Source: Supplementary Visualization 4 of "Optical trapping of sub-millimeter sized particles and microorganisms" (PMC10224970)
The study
The authors build an asymmetrical counter-propagating laser trap, in which one beam is folded back on itself to give a loose focus from one side and a tighter focus from the other, and test it on beads and microorganisms in liquid.

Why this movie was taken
It belongs to the tests on elongated organisms, using a three-beam version of the trap: the incoming 830 nm beam (about 80 mW), its retro-reflection (about 30 mW), and an added 785 nm beam (about 30 mW) focused at a separate point. The subject is a C. elegans larva, stage L2, in liquid; strain is not stated. The view is a single greyscale panel, apparently bright field through the side-view objective, with no fluorescent marker mentioned for this movie. Printed arrows and labels mark "3D Trapped C. Elegans" and "Non Trapped Particle", the latter a free particle for comparison. No clock or scale bar is printed; frame interval and playback speed are not given.

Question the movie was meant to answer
How do the position and orientation of the larva behave over time in the beams, compared with a free particle nearby?

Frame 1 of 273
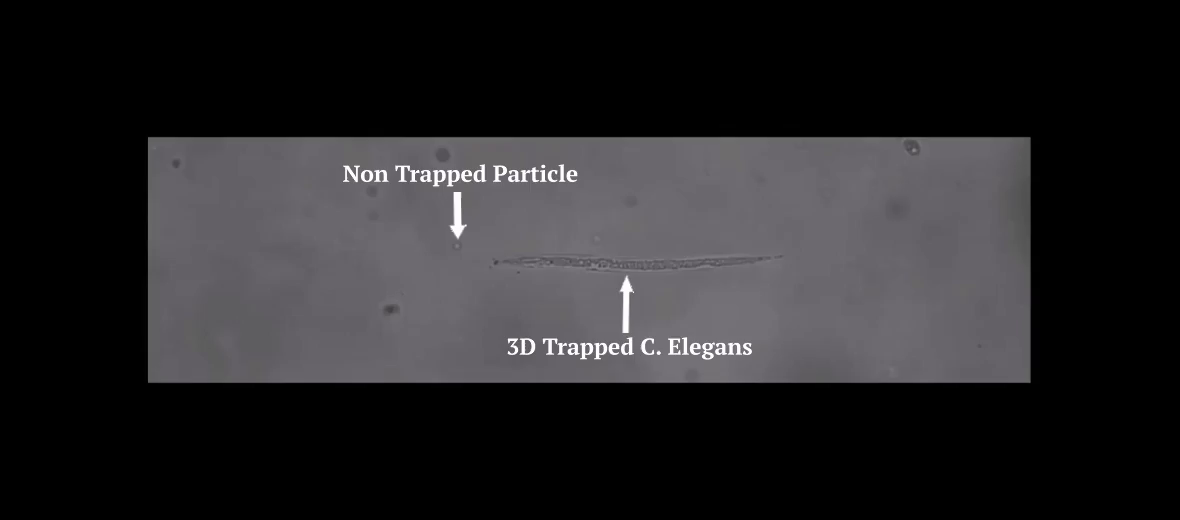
The system is a single C. elegans L2 larva suspended in liquid: a tube of cells inside a flexible cuticle, kept taut by internal fluid pressure. Body-wall muscles work against that pressure, and in free liquid a healthy larva normally thrashes, with dorsal and ventral muscles contracting alternately to bend the body into C shapes about once or twice a second. Its tissues refract light more strongly than water, so laser beams can push on it and draw it toward bright regions. The experiment asks whether three beams, two counter-propagating and one focused separately, can fix both the position and the orientation of such a long body, while a nearby free particle reports drift of the liquid.

Here the larva lies almost straight, with only a shallow curve and no swimming bend. One end tapers to a fine point, probably the tail, which would make the blunter end, nearer the free particle, the head. Coarse granules fill the mid-body, most likely lipid and gut granules in the intestinal cells, and the outline looks intact. The straight posture could reflect optical alignment, but also inactive muscle, from immobilization, heating or death, or a pause between bends. One frame can't separate these, nor show that the larva is being held.

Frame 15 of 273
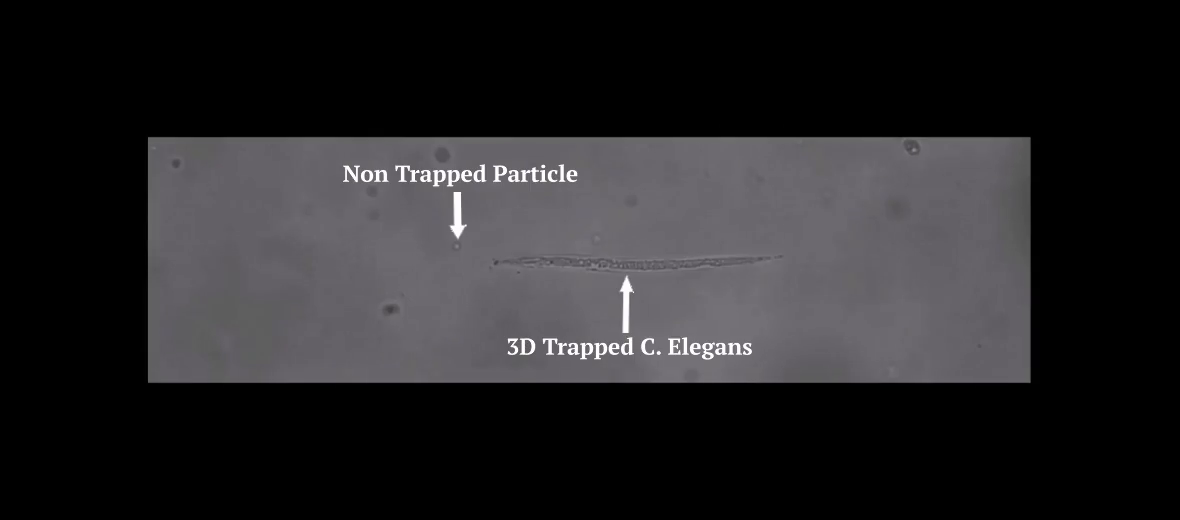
The larva holds still over this stretch: its body keeps the same shallow curve, both ends stay in place, and neither the head nor the tail makes even a partial bend. The gut granules also keep their arrangement along the mid-body, so the larva shows no sign of rolling about its long axis or contracting along its length.

The free particle has hardly moved either, so these frames offer little contrast between a held and an unheld object. Worms are denser than water, and paralysed adults are known to sink at about 430 µm per second in buffer [PMC8439010]. A larva is much thinner and would sink more slowly, but probably still visibly, so its constant height already hints at support if this side view shows the vertical. If playback is near real time, these frames cover only about half a second, roughly one swimming stroke or less. That leans slightly toward quiet muscles, but a short pause remains possible.

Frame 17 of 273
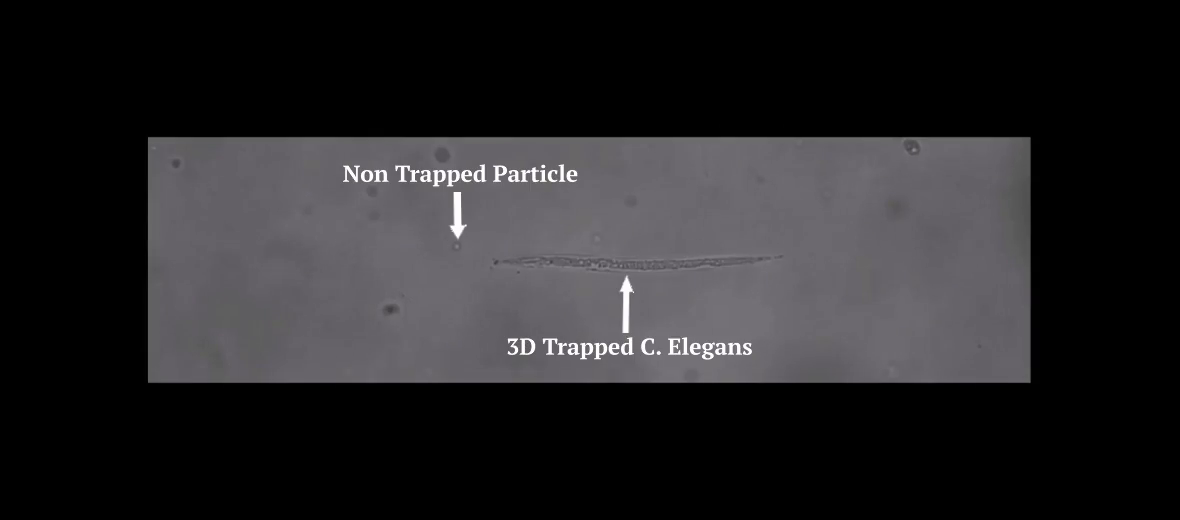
The larva does not visibly change over these two frames: it keeps the same shallow curve from end to end, neither tip deflects, and the gut granules stay in register along the mid-body. The body-wall muscles therefore produce no bend, but the interval is probably far shorter than one swimming stroke, so it adds almost nothing to the case for inactive muscle over a brief pause.

The free particle also stays where it was, so the liquid still exerts no noticeable drag on either object. The hold of the beams remains untested; what would reveal it is the larva keeping its place and its heading while the particle drifts past.

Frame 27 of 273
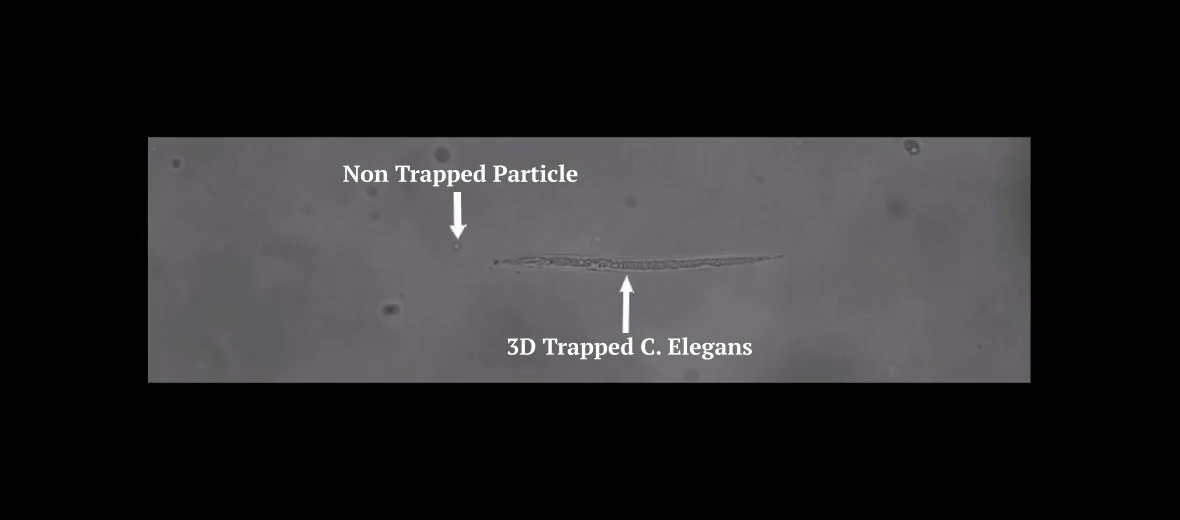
The larva again shows no movement. Its shallow curve, both tips and the gut granules stay as they were, with no bend passing along the body. If playback is near real time, the stretch since the start now approaches a second, about one swimming cycle for an active larva, which favours quiet body-wall muscles over a brief pause.

The free particle shows no clear drift here, and the pale particle beside the mid-body shifts toward the larva by only a small fraction of its own width. Such small steps need caution, because the compressed video carries much of each frame over unchanged until it refreshes, so slow motion in the liquid can be hidden for many frames. A full thrash would be far too large to hide in this way, so the absence of bending is the safer observation. Stillness of the particles between neighbouring frames does not show that the liquid is still, and the comparison with the larva needs a longer stretch.

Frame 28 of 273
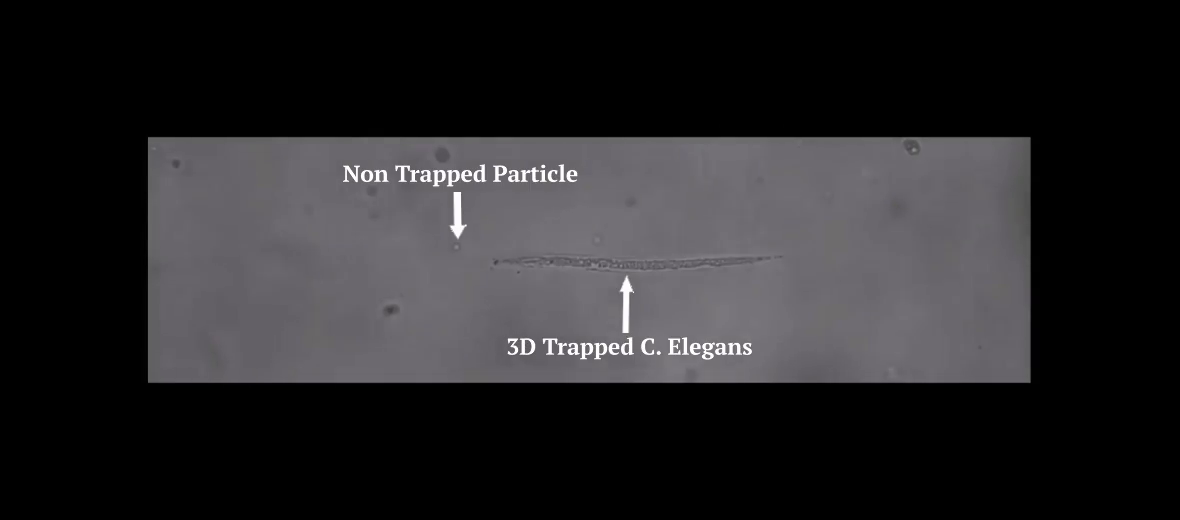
The larva does not visibly change over this single-frame step: its shallow curve, both tips and the gut granules all stay as they were, so the body-wall muscles make no detectable bend. One frame is probably only a small fraction of a swimming stroke, so the step adds nothing to the choice between inactive muscle and a brief pause. Optical restraint is not a likely third cause of a straight posture in an active larva: beams of this power push with at most hundreds of piconewtons, whereas worms pushing against soft pillars deliver tens of micronewtons [PMC8195402]. Even a much weaker larva should bend in spite of the light.

The free particle sits very slightly farther from its arrow, by less than a tenth of its width, and nearby debris shifts the same way by less. The whole background changes at once, so this is probably several frames of slow creep released by a video refresh. The larva does not share it. The contrast is still too small to credit to the beams.

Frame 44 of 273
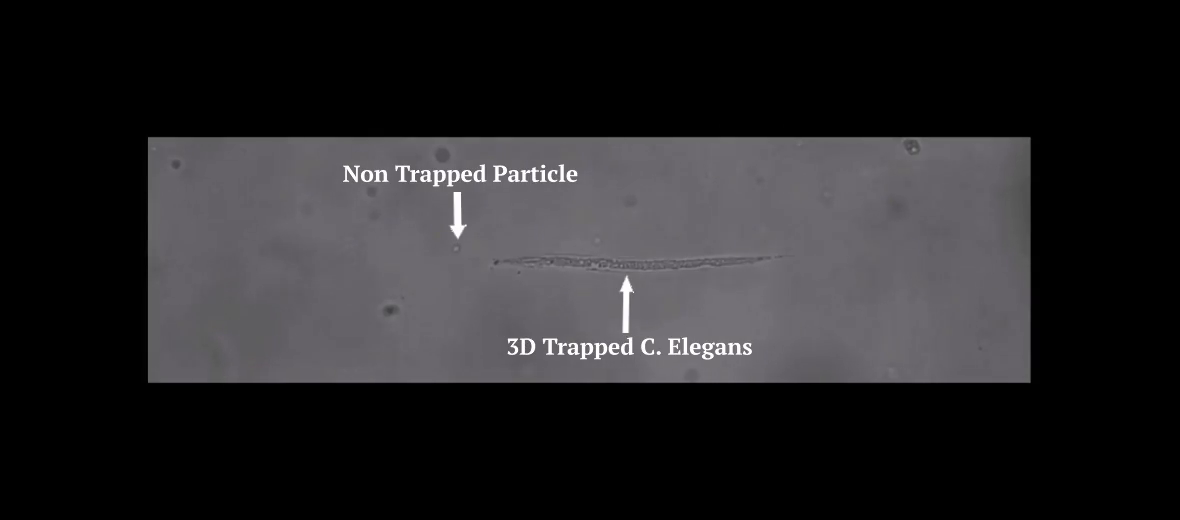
The larva still does not visibly change. Its shallow curve, head and granular intestine hold their positions throughout, so its body-wall muscles produce neither a bend nor a shortening. The finest part of the presumed tail can be followed slightly further in the last frame, but the granules have not shifted along the body. This is therefore more likely faint detail resolved by the video than the larva stretching or sliding. A thin, whip-like point fits a larval tail and modestly supports the earlier head-to-tail reading.

The free particle, by contrast, has crept away from its arrow by about a sixth of its own width over these frames, and by about a quarter of its width since the start. The pale particle beside the mid-body moves the same way, toward the larva, so the liquid or the particles in it are moving. If playback is near real time, the larva has now been quiet for longer than a typical swimming cycle, which favours resting or inactive muscle over a pause between strokes.

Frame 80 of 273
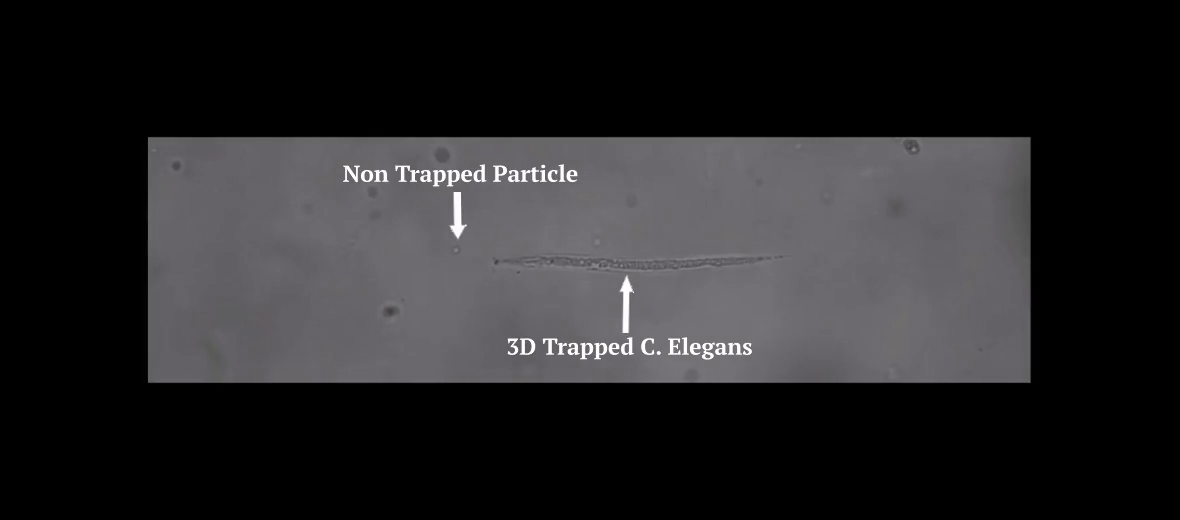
The larva stays quiet through this interval, with no bend, shortening or roll: its shallow curve, head position and the granules in its intestine stay in register. The finest stretch of the presumed tail is slightly harder to follow again while the rest of the body stays fixed, which supports the earlier view that its visibility reflects video detail rather than the larva stretching.

If this is near real time, the quiet period now spans roughly three seconds, or several swimming cycles, making a brief pause between strokes less likely than a longer quiescent bout or inactive muscle. Worms in liquid are known to alternate swimming with rests lasting seconds to hours [PMC7478975], so a rest is plausible. The free particle creeps a further seventh or so of its width from its arrow. The pale particle beside the mid-body and two of the larger dark pieces of debris move the same way by similar or smaller amounts, while other debris stays fixed. Slow settling or weak flow therefore moves the surroundings while the larva keeps its place and heading, the first sign that something holds it.

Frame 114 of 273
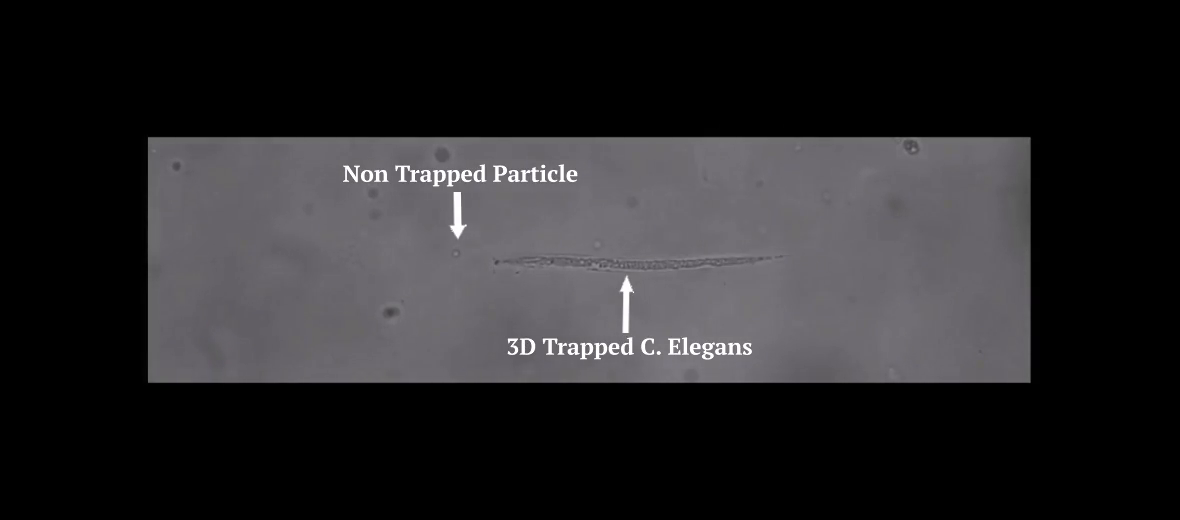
The larva stays quiet again: its shallow curve, both tips and the intestinal granules remain in order, so the body-wall muscles produce no bend, shortening or roll. The whole body lies about 0.2% of its length farther toward its tail than at the start, with front and rear sharing the shift. A muscle contraction would move one region against another, so this is more likely a passive slip along the long axis. If playback is near real time, the quiet spell has passed three and a half seconds, which points to a longer quiescent bout or inactive muscle.

The free particle creeps about a third of its width farther from its arrow over these frames, and about three quarters of its width since the start. The pale particle beside the mid-body keeps pace, and some larger debris moves the same way more slowly while other pieces stay fixed, so this is neither a held image nor a stage shift. Settling or weak flow would explain it. The larva is larger and, if denser than the liquid, should sink faster than so small a particle, so its constant height favours support by the beams or by a surface.

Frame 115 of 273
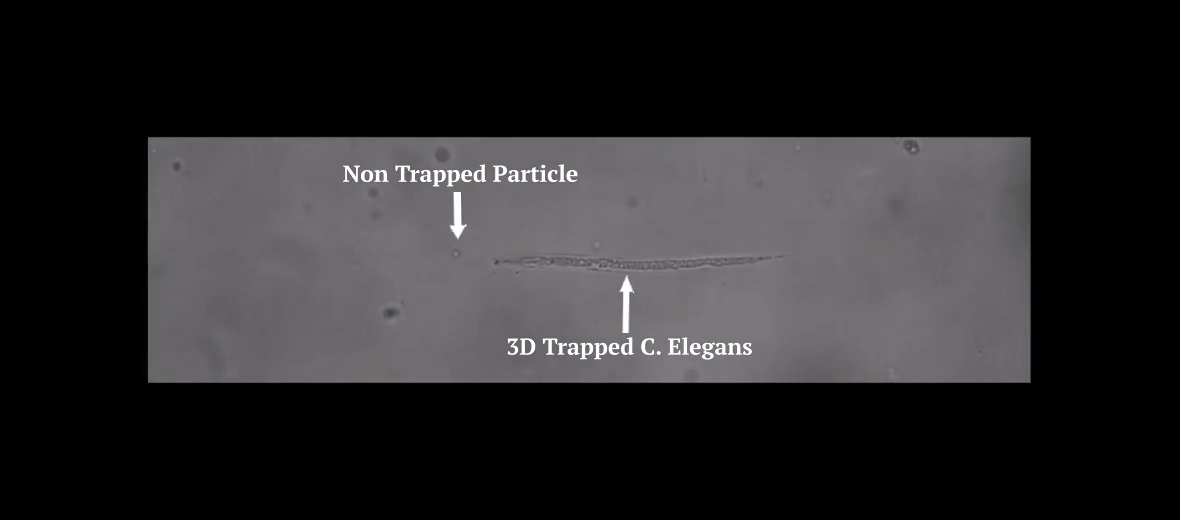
The larva does not visibly change over this single-frame step. Its shallow curve, head and intestinal granules stay in register, and the fine tail neither bends, retracts nor extends, so its body-wall muscles produce no detectable movement. One frame is probably only a small fraction of a swimming stroke, so it can't distinguish quiescence from inactive muscle.

The free particle stays at its displaced position rather than snapping back, as expected for one-way creep, although one frame is too brief to show a further step. A faint speck beyond the tail fades as the background smooths, more likely video compression than debris leaving the focal plane, so it isn't evidence of flow. The step therefore adds no separation between larva and particle, but the separation already built up since the start remains.

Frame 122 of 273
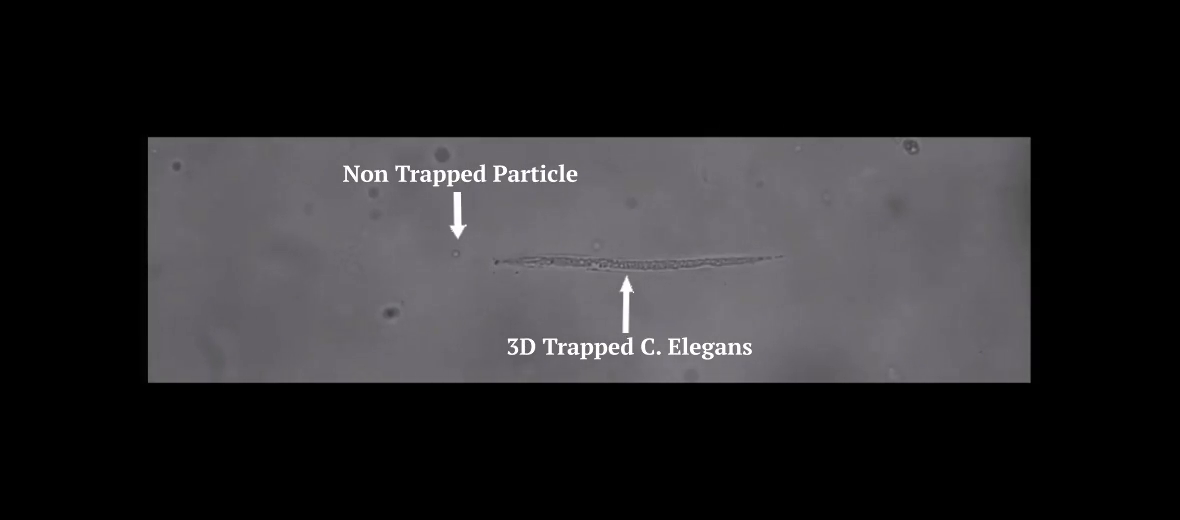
The larva remains quiet, with no bend, shortening or roll: its shallow curve, head and intestinal granules all stay in register. The faintest end of the presumed tail drops from view early in this stretch and does not return, but the darker segments just in front of it keep their places. A tail pulled in by muscle would carry those segments with it, so this is more likely faint detail lost in video compression than a twitch or a tilt out of focus.

The free particle moves too little over so few frames to judge by itself, but it keeps its displaced position, and the pale particle beside the mid-body moves slightly closer to the larva. Both fit the slow one-way creep seen over longer stretches, which would advance each by only a few hundredths of the free particle's width in this time. The interval is probably a fraction of a swimming stroke, so it can't separate quiescence from inactive muscle. The larva does not join the creep.

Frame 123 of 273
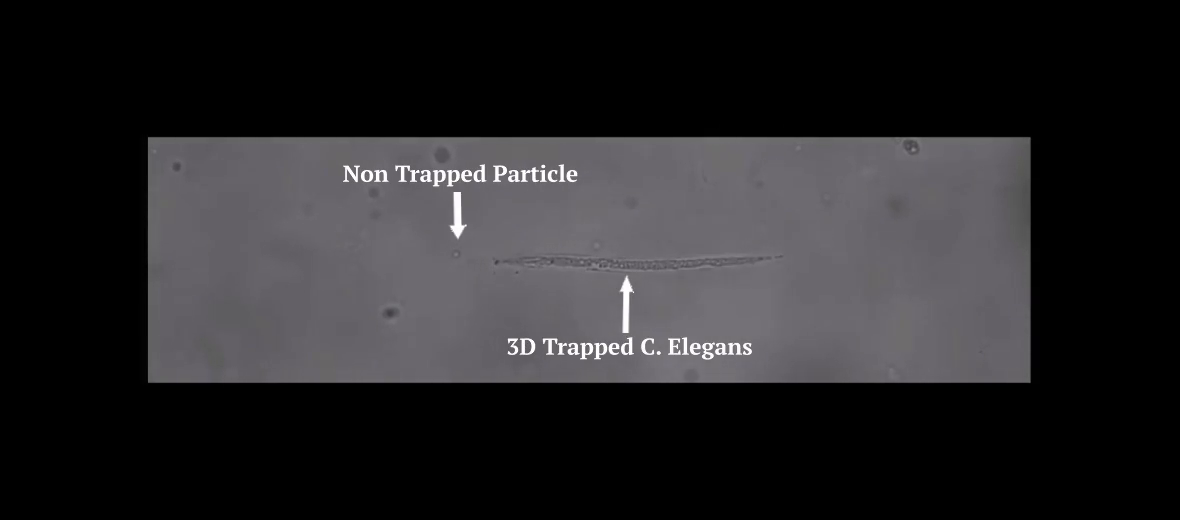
The larva does not visibly change over this single-frame step. Its shallow curve and both ends stay in place, and the intestinal granules keep the same order and spacing beneath the cuticle, so the body-wall muscles produce no detectable bend, shortening or roll. The step is probably a small fraction of a swimming stroke, so quiescence and inactive muscle both remain possible.

The free particle makes no step large enough to judge. Several out-of-focus specks around the larva soften or vanish together while sharper debris keeps its position. Such a simultaneous loss of faint detail fits a video compression refresh better than particles sinking out of focus, so it isn't evidence of flow. It also supports the earlier reading that the fading tail tip was an image effect rather than a twitch. The contrast between larva and particle rests on the longer stretches, where the particle creeps and the larva stays.

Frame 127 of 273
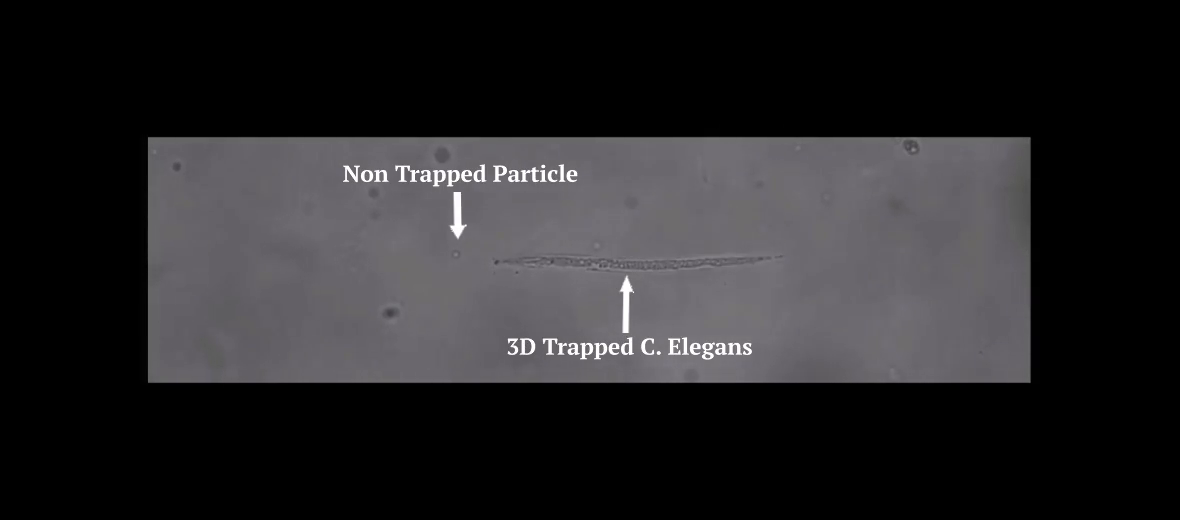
The larva does not visibly change over these four frames. Its tail keeps the same taper and direction, and the intestinal granules in the rear half of the body stay in register with the cuticle, so the body-wall muscles produce no bend and the body does not slide or roll. Because the narrow tail would show even a weak twitch of the posterior muscles early, its steadiness suggests the quiet extends to that end. The interval is probably only a fraction of a swimming stroke, however, so it can't separate quiescence from inactive muscle.

The free particle moves too little in four frames to judge. A faint speck beside the tail appears in one step and then stays put, as does other soft detail nearby, which fits the video refresh suggested earlier better than debris drifting into focus. These frames alone say nothing new about the beams' hold on position and heading.

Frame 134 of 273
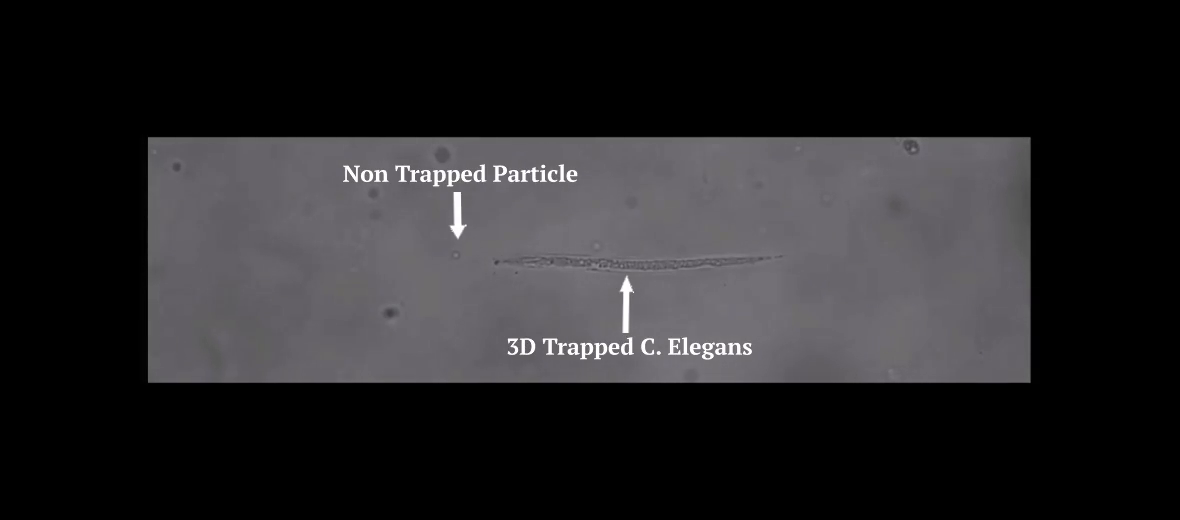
The larva does not visibly change over these seven frames. Its shallow curve, head and intestinal granules hold their places, and the short dark segments near the end of the tail keep the same spacing and direction at every step, so the posterior body-wall muscles neither bend nor shorten it. At near real-time playback this would be about a quarter of a second, long enough for an actively thrashing larva to complete a sizeable part of a stroke. The stillness therefore extends the quiet spell slightly, without showing whether the larva is quiescent or has inactive muscle.

The free particle edges slightly farther from its arrow, by less than a tenth of its width, in line with its earlier pace. The pale particle beside the mid-body also moves a little closer to the larva. These steps are close to frame-to-frame flicker by themselves, but they continue the same one-way creep, and the larva does not follow it.

